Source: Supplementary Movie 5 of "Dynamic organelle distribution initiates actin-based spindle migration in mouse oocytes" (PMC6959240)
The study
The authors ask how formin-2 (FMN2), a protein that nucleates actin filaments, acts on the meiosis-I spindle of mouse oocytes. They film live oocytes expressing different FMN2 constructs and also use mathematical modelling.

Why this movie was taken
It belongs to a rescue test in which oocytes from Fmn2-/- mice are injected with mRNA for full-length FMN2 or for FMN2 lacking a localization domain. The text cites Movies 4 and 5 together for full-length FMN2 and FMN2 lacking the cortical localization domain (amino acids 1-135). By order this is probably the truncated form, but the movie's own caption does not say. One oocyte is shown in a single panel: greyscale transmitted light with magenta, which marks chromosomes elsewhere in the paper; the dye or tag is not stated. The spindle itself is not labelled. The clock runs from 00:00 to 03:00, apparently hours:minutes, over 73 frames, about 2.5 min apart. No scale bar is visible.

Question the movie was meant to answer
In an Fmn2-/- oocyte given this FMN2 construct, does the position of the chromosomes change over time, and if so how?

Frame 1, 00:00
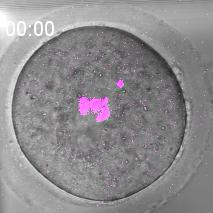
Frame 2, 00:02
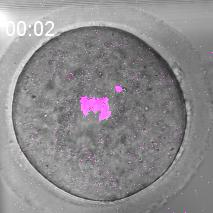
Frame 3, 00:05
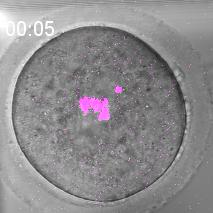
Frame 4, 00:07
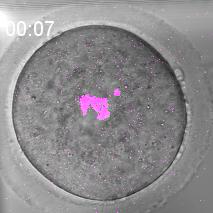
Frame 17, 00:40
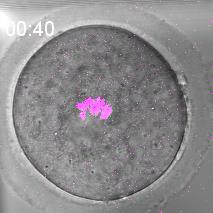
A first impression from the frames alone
An early straggler crosses the chromosome group almost along the line the whole set later follows. Seen: a small body starts on the side the group later moves toward. It reaches the group, slides along its flank, hangs on the opposite side (about 00:20 to 00:30), then rejoins. Its track lies within about 5 to 10 degrees of the later outward path measured against the cortex. Established: an unaligned bivalent can travel between spindle poles, and meiosis-I spindles usually migrate along their long axis. Inference: the spindle axis, and so the migration line, may have been set well before the set began to move. Only one track in one cell supports this, so chance alignment is possible.

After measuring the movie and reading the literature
Stray chromosome reveals early spindle axis, already known
In this mouse egg cell a stray chromosome shuttles across the chromosome group in nearly the same direction that the whole group later travels, probably because both movements follow the long axis of the spindle, which was not itself labelled.

A mouse oocyte must move its meiosis-I spindle from the centre toward the edge before dividing. Here an Fmn2-null oocyte is rescued; Supplementary Fig. 1a shows the same cell labelled full-length FMN2, so this is not the truncated construct.

The limits come first. The spindle and kinetochores are unlabelled, everything is 2D, and the straggler claim rests on 2 cells. One available check went against a strict rule: in Movie 4 the perpendicular to the chromosome plate differs from the migration line by 29-42 deg.

The observation itself holds. One small chromosome-coloured body starts on the side the group will later move toward, about 31 px (roughly 13 um) from the group along the track. It comes in along the group's right flank, emerges on the far side in frames 9-13, and merges. A similar body appears on the leading side in frames 20-22, in the same lane; that the two are one chromosome is inference. After subtracting cell drift, the track lies at 66 deg and the group's later path at 65 deg. Other choices of frames give 71 and 61 deg, so the gap is 1 to about 10 deg. The track runs beside the path, 12-17 px away, rather than on it. The group has almost no net motion until about frame 25.

The interpretation is partly supported. The plate normal, a stand-in for the spindle axis, stays at 66-72 deg. It lies within about 11 deg of migration in 3 of 4 migrating cells (Movies 5, 1, 3). In Movie 3 small bodies appear first on the leading and then on the trailing side, along about 75 deg, against migration at 69-75 deg. Straggler tracks in Movies 1 and 4 were not measured. The simplest account is a late-aligning bivalent shuttling on a formed spindle that later moves roughly along its long axis. Microtubule attachment and cause are untested, and nothing shows that the straggler influences direction.

The idea is already in print. PMC8077531 states that the mouse meiosis-I spindle migrates straight along its long axis to the closest cortex, without rotating, citing work from 2000. The source paper builds this axis into its model and notes misaligned chromosomes even in some wild-type oocytes; its reviewer reply mentions oscillating chromosomes. I found no angle comparison there or in seven searches. What remains is a small methodological point from two cells: a stray chromosome's path may show the migration line without a spindle label.

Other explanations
1. Chance alignment in projection, about 12%. For: one main track; two random undirected lines fall within 5 deg about 6% of the time and within 10 deg about 11%; Movie 4's plate normal does not fit. Against: plate normal agrees in this cell, and Movie 3 repeats the pattern.

2. The straggler is carried by cytoplasmic flow or actin rather than by the spindle, about 4%. For: tubulin is not labelled. Against: it crosses along a fixed lane while the group has little net motion.

3. The straggler or early axis actively sets the migration direction, about 3%. Untested; nothing separates this from both simply reporting the spindle axis. Movie 1 migrates with no obvious detached straggler in the 13 of 37 frames viewed.

4. Drift, rotation or a non-chromosome particle, about 1%. For: the cell drifts in nearly the same direction. Against: drift was subtracted, rotation is small, and the body matches the chromosomes in display and merges with them.

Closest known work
PMC8077531 (relevant passages opened), the nearest: states that the mouse meiosis-I spindle does not oscillate or rotate in metaphase but migrates straight to the closest cortex along its long axis, citing Verlhac et al. 2000 (not opened). Same: the axis gives the migration line in advance. Different: no straggler used as axis marker. Left as new: only that a stray chromosome's track reported that line in the 2 cells measured.

PMC3220673 (passages opened): mentions asynchronous bivalent congression and spindle formation in mouse oocytes, with attachments routinely corrected, citing Ellenberg-group work (not opened). Same: late-aligning bivalents. Different: no migration direction.

PMC6959240 (source, opened): long-axis model, acknowledged misalignment and oscillation; no angle comparison found.

PMC3128265 (searched within): no match for axis or direction terms.

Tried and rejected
Against the reading: Movie 4 plate normal 29-42 deg from migration; gaps widen to about 10 deg when the inbound leg or all frames are used; the track is displaced sideways by 12-17 px; the 'closest cortex' part of the known rule does not fit the starting offset here (122 against 65 deg), though the chosen end is on the offset side of the axis; 5-7 deg late rotation of rim and cytoplasm was not corrected; identity gaps at frames 14-19 here and frame 19 of Movie 3.

Tried: drift as the cause of the match, subtracted and rejected; particle artefact, rejected because the body merges with the chromosomes; reading the spindle outline in transmitted light, a pale zone too indistinct to measure; Movie 7, no migration and a loose plate; Movie 9, spindle void seen to move toward one end by eye, not measured. Straggler tracks in Movies 1 and 4 not measured. Seven searches, open-access titles and abstracts only, gave no paper comparing a straggler track with migration direction.

